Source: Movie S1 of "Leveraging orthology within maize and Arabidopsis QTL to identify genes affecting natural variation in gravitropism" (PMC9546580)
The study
The authors film primary roots of maize seedlings from a set of recombinant inbred lines (from a B73 x Mo17 cross), measure root tip angle automatically in every image, and use the measurements to map genome regions linked to variation in the response to gravity.

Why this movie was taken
It is an example of the raw recordings, showing seedlings of one arbitrarily chosen inbred line. It opens with a title card. After that there is one view: seven seedlings in a column on a vertical agar plate, kernels on the left and roots on the right. Infrared light (940 nm) from behind makes them dark silhouettes; there is no fluorescent marker. The plate was turned 90° at the start. There are 61 images, 3 min apart, over 180 min. The original cameras gave 10 pixels per mm, but the movie is resized and has no scale bar or clock.

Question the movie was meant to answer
What do the position, shape and tip direction of each root do over the 3 h after rotation, and how alike are the seedlings of one line?

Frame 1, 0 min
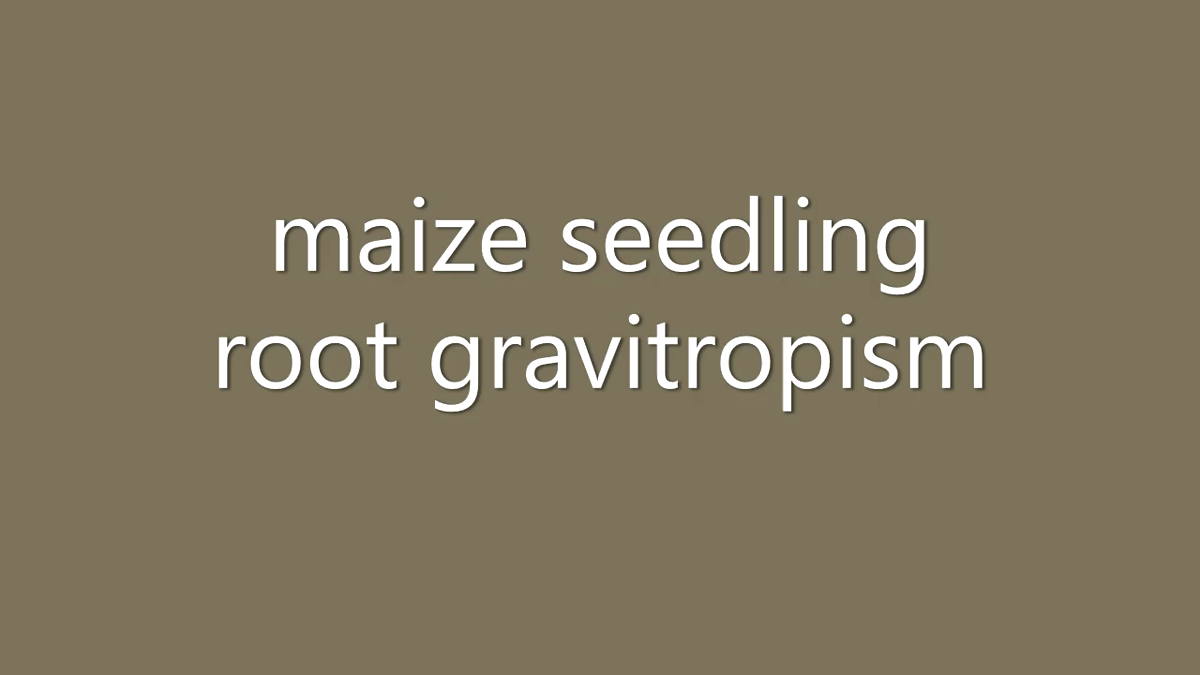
The maize primary root steers by gravity with sensing and bending kept in different tissues. In the root cap at its tip, columella cells hold dense starch-filled amyloplasts; work in maize and Arabidopsis indicates that when a root is tipped sideways these settle within minutes onto the new lower side of each cell. PIN auxin carriers then send more auxin along the lower flank, back through the outer tissues to the elongation zone a few millimetres behind the tip. There auxin slows cell expansion, so the upper flank outgrows the lower and the tip swings down. As it nears vertical, the stimulus weakens and the auxin asymmetry fades.

The experiment turns seven seedlings of one recombinant inbred line by 90° and follows their silhouettes for 3 h. Tip angle reports the summed output of sensing, auxin transport and differential growth, not any one step. Because inbred siblings are nearly identical genetically, differences among them should mostly reflect seed, germination, starting angle and growth rate.

This opening frame is only the title card, so no seedling is visible yet. The roots have presumably just been turned, with tips near horizontal and little curvature, but the first seedling image must confirm that.

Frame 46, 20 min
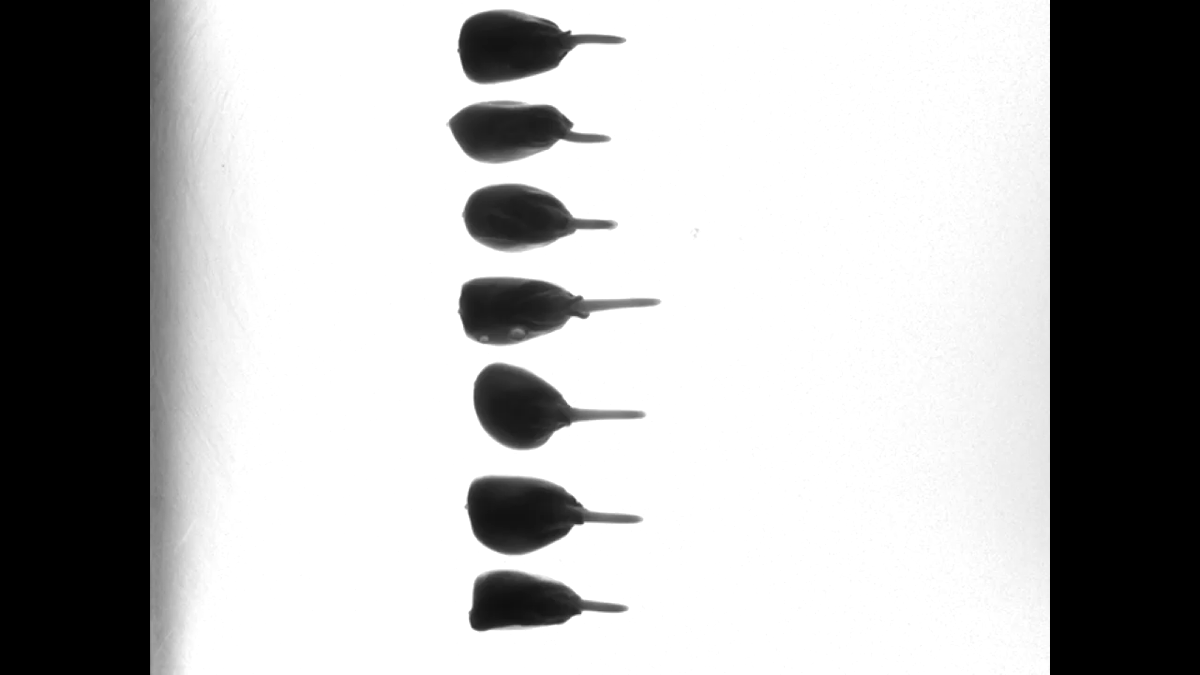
The seven primary roots are at the very start of their response, lying almost horizontal with no bend behind any tip. This is the first of the 61 images, so the plate has only just been turned; the labelled time counts the title card, and the times given from here on run from this image. Curvature is not expected yet: amyloplasts need minutes to settle and auxin more time to reach the elongation zone, and a silhouette shows neither. A straight root means only that its two flanks have not yet elongated differently.

The siblings already differ. The longest visible roots are almost twice the length of the shortest, and the middle root tilts about 3° upward while most others lie level or up to about 5° below horizontal. Germination timing, early growth and placement on the agar probably explain this better than genotype, so each root's later turn should be judged from its own starting angle.

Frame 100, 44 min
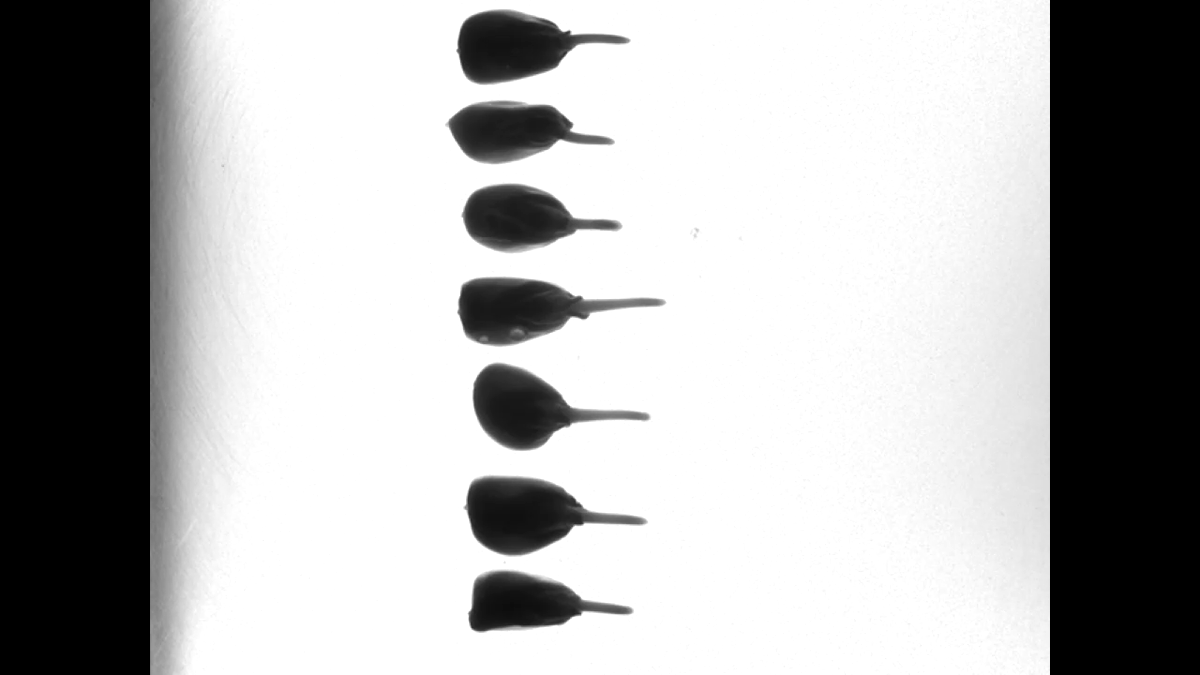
The roots are elongating steadily, and 27 min after turning their gravity response only begins to show. Each has gained roughly half a root width in length while the kernels stay in place, so this is growth and not sliding. Short and long roots gain similar absolute amounts, so the shorter ones have extended by up to about 14% of their visible length and the longest by about 8 to 9%. That fits extension from a similar elongation zone behind each tip and not from the whole root.

Steering is weak but already shared. Every apex has turned down by only about 2 to 6° from its own start, beginning around 20 to 30 min, and the upward-tilted middle root has just come level. The upper flanks are probably starting to outgrow the lower ones, as auxin asymmetry would produce. The second, fifth and seventh tips have dropped most, but some of that is growth along an already sloping shaft, and such small angles do not yet justify ranking the siblings.

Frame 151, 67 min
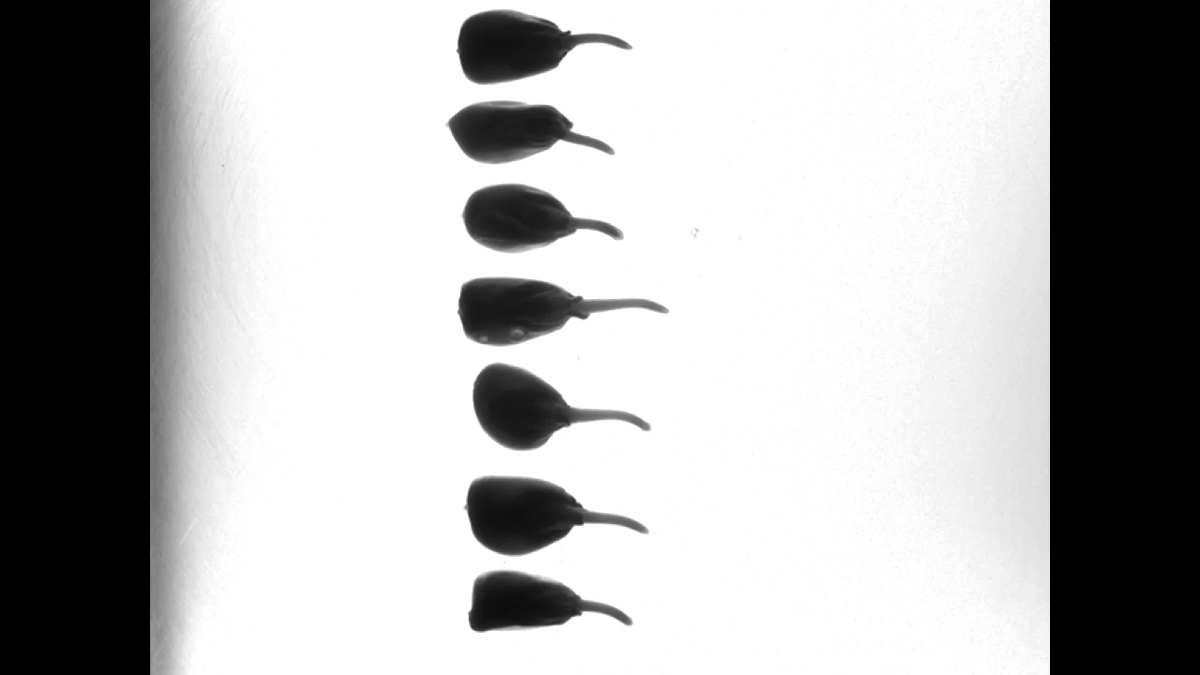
All seven roots are now clearly turning down, so differential growth has become the dominant visible process. Between 27 and 51 min the tips swing from a few degrees to about 20 to 37° below horizontal, at roughly 1° per minute. In most roots the shaft keeps its heading near the kernel while the young part behind the tip arches, convex side up, so the upper flank is outgrowing the lower and the root is not simply sagging. In the second root, the shortest, the tilt already reaches the part leaving the kernel although the kernel itself does not rotate, so its growing, bending zone probably occupies almost all the exposed root.

Elongation continues at much the same pace during the turn; the tips descend far more than they advance outward because the heading changes. The third root, short and nearly straight at 27 min, bends visibly by 36 to 39 min and is now among the most curved. The middle root turns at nearly the common rate but stays shallow, partly because it started above horizontal.

Lower-flank auxin probably drives the bending, though no reporter shows it. All tips remain far from vertical, so the stimulus should persist.

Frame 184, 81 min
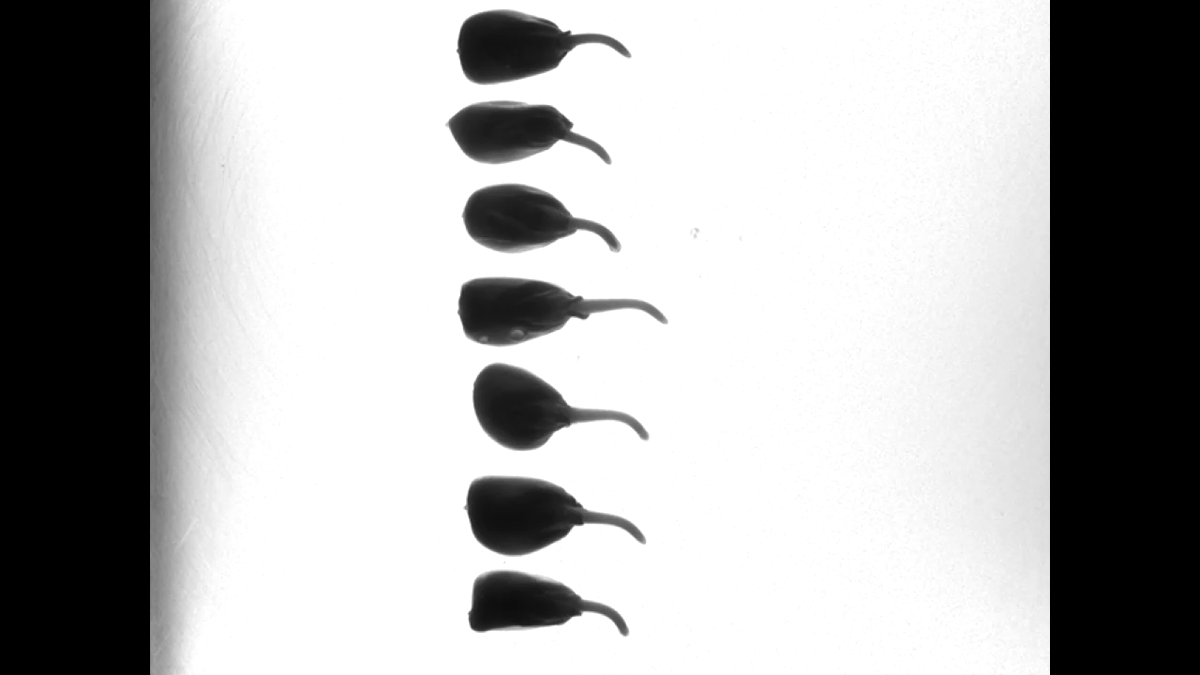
All seven roots bend at their fastest, or close to it, at about 1 to 1.5° per minute, and the turn is now strong enough to pull the tips slightly back toward the kernels as they descend. Elongation alone would carry each tip outward along its sloping heading, so the retreat shows the apex swinging around the curved zone as the upper flank outgrows the lower. It is largest in the second, third and seventh roots and barely present in the first and middle ones. By 69 min most tips point about 40 to 50° below horizontal, and the seventh about 63°, so a gravity stimulus remains and lower-flank auxin probably still restrains expansion there.

Bending does not replace growth: every root lengthens along its curved midline about as fast as before. The flanks therefore share elongation unequally without a clear fall in the total. The older shaft keeps its heading in the long roots, consistent with cells there having finished elongating, but the second root goes on tilting down right to the kernel. The middle root remains among the shallowest yet turns at least as fast as most siblings, which supports a starting-angle contribution.

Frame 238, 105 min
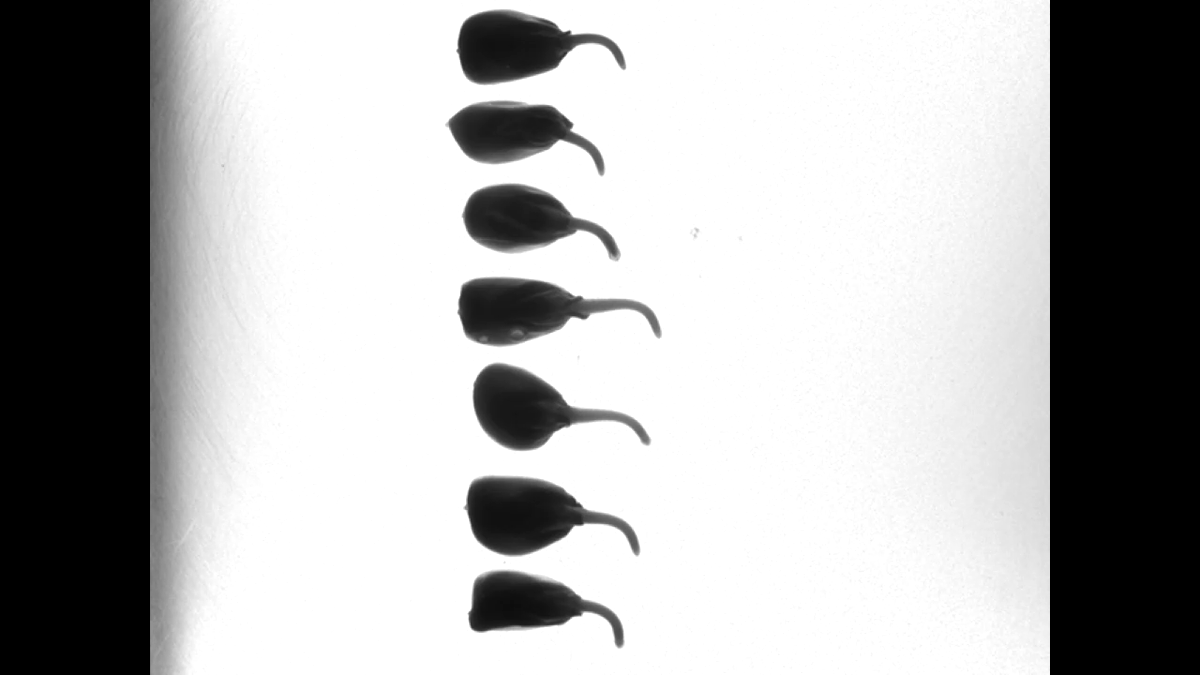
The siblings' gravity responses now diverge. Between 69 and 96 min the first, second, middle, sixth and seventh tips keep swinging down and retreat toward their kernels, so the upper flank is still outgrowing the lower behind each apex. The seventh comes within about 5° of vertical, completing nearly the whole turn, while those four siblings reach roughly 67 to 77°. The middle root is now steep and strongly arched despite its upward-sloping base, so its earlier shallowness was mainly a starting-angle handicap and not a weak response.

The third and fifth roots stop early. The fifth settles near 56° by about 80 min, and the third near 65° by about 87 min. Arrival at vertical cannot explain this, and neither can growth arrest, because both keep lengthening at about the pace of several siblings that still turn. Their auxin asymmetry may have faded early, their tissues may have become less responsive to it, or the agar may be resisting the turn; silhouettes cannot separate these. Since the siblings are nearly isogenic, the spread is probably mostly non-genetic.

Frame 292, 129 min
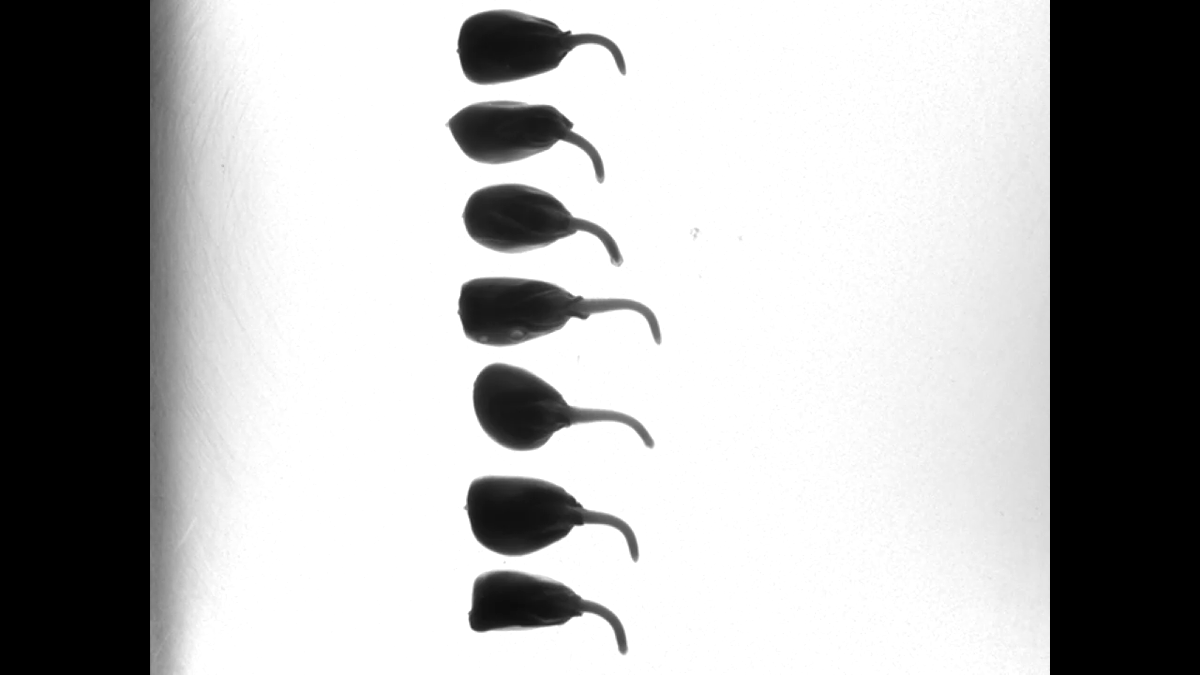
The roots shift from rapid bending to growth along their new headings, each at its own angle. In the first, second and middle roots the retreat toward the kernel has ended and the tips move almost straight down; the sixth still drifts back slightly. Their apices steepen by only about 5 to 7° between 96 and 123 min, a small fraction of the earlier rate, so the two flanks now elongate almost equally.

The third, fifth and seventh tips move outward as they descend. The fifth holds a slope of about 57° and advances outward at least as much as it drops, so elongation continues with turning stalled. The seventh, nearly vertical at 96 min, has come back up by about 5° and its arch is looser. Equal flank growth would only have held that heading, so its lower flank is now probably outgrowing the upper, unless agar contact deflects it.

Bending thus fades before vertical in all but the seventh. In Arabidopsis, auxin asymmetry can fade well before vertical, which may apply here. Untreated maize roots in another study turned to only about 80° below horizontal and then held that angle for hours (PMC7010715), so stopping short is not by itself a defect.

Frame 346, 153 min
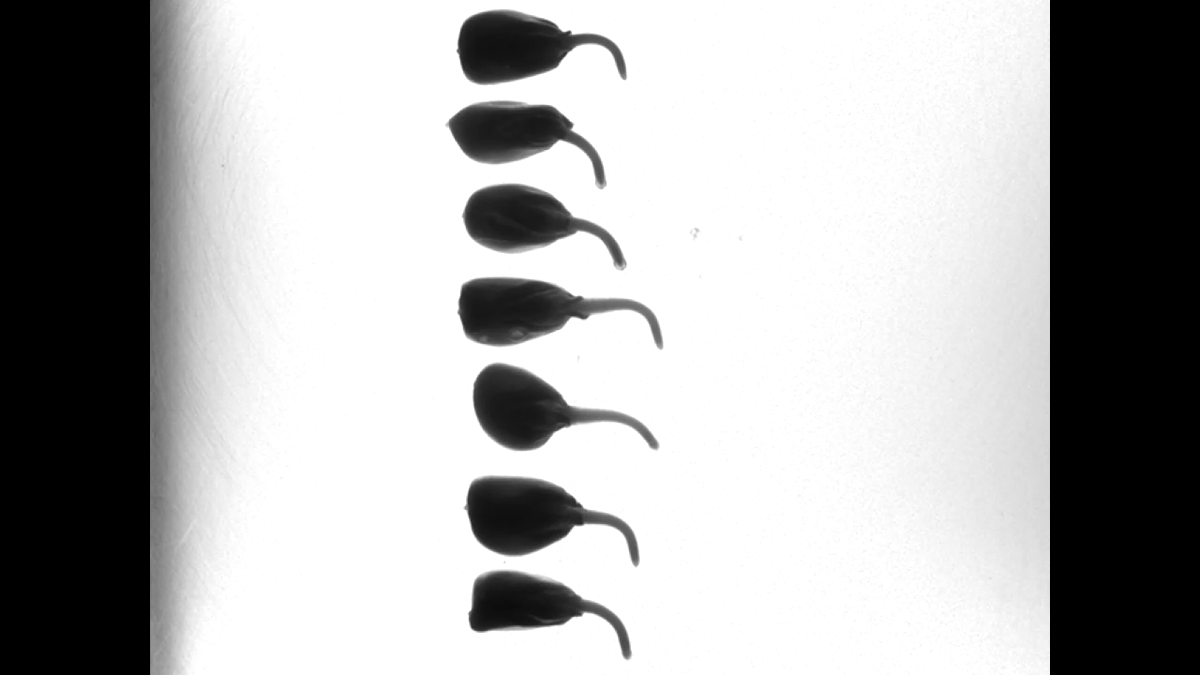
The seven roots are now mostly elongating, with little net turning. Six lengthen by similar amounts between 123 and 150 min, whether steep or shallow, and the seventh somewhat more, so growth has not stopped in the siblings that turned least. The first, second and sixth tips move almost straight down and the middle one nearly so; the first still steepens by a few degrees, so any bending left is slight.

The fifth root goes beyond a stall. Its tip moves outward more than twice as far as it descends although its apex slopes at over 50°, and that apex becomes about 5° shallower. The curved zone is therefore opening, with the lower flank now outgrowing the upper. The third and seventh keep apices near 69° and 81°, yet their tips drift outward by nearly as much as they drop, so their older curvature is probably relaxing behind an apex of steady heading.

Maize roots bent by gravity do straighten themselves once the stimulus is withdrawn on a clinostat, a response called autotropism (PMC7010715). Here gravity still acts, so that comparison is only suggestive, and nutation or agar contact could look the same.

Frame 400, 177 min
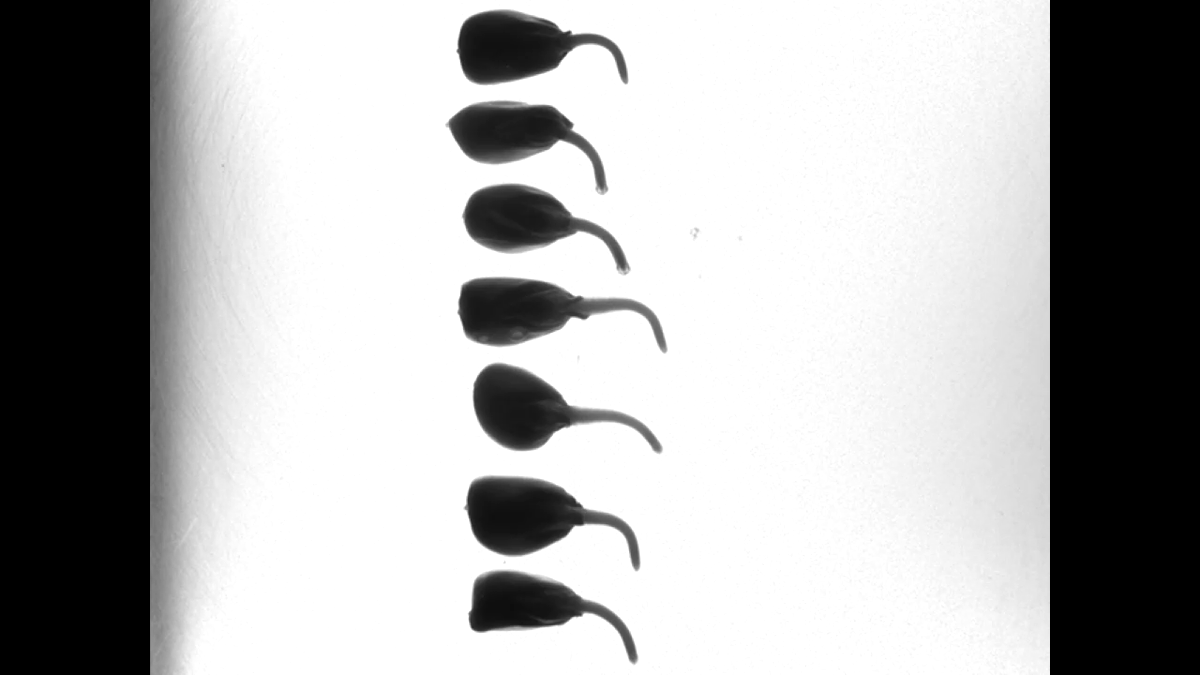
The roots approach the end of the recording still elongating, but net gravity bending has stopped or even reversed in some siblings. The seventh root shows reversal most clearly: its apex points steeply down, yet its tip drifts outward more than it descends. Growth along its axis would do the opposite, so the bend is opening, probably because the lower flank now outgrows the upper; its tip has lost about 5° since 150 min and roughly 8 to 10° since it was nearly vertical. The middle root, which had been descending almost straight, now moves outward about as much as down and becomes about 4° shallower. Autotropism or nutation could explain both, as could agar contact.

The fifth root advances roughly along its own sloping axis and no longer becomes shallower, so its opening has not clearly continued. The third holds its heading with some outward drift, while the first and sixth still descend steeply at nearly constant angles.

Tip angle at 3 h therefore combines turning with later straightening. Near-isogenic siblings shared the early downturn but not its extent or aftermath, which is why a line's response needs many seedlings and a full time course.

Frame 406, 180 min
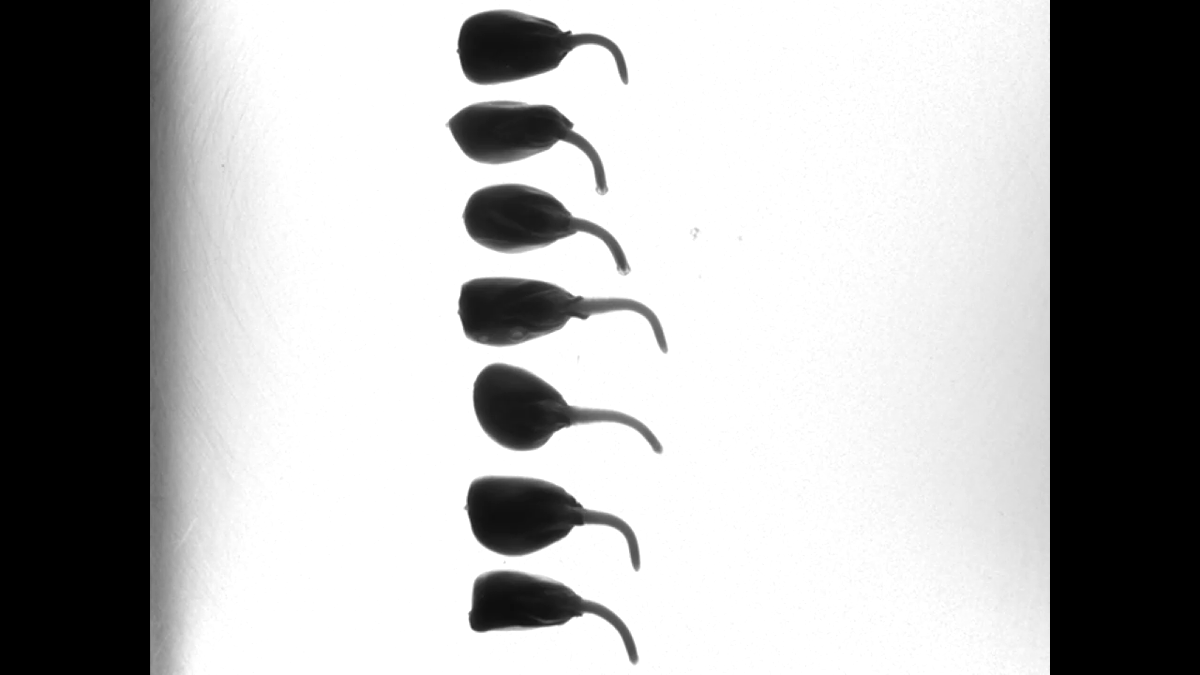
The seven roots show no resolvable change in heading or curvature over this last 3 min. Their tips shift by less than the movie can reliably resolve. At the pace kept throughout, a little over one root width per hour, a single interval should add only about a fifteenth of a root width. Stillness here is therefore not evidence of growth arrest, nor can it show further straightening.

The lack of rapid turning agrees with the late phase already seen, in which the flanks behind each apex elongate nearly equally. All tips finish short of vertical: the second and sixth at about 80 to 83° below horizontal, the first and seventh in the mid-70s, the third and middle near 70°, and the fifth near 55°. Some gravity stimulus probably remains, most obviously in the fifth. Untreated maize roots elsewhere held about 80° for hours (PMC7010715), so several of these angles may be lasting ones. Whether the fifth would resume bending or the seventh straighten further is left open, because the recording ends here.

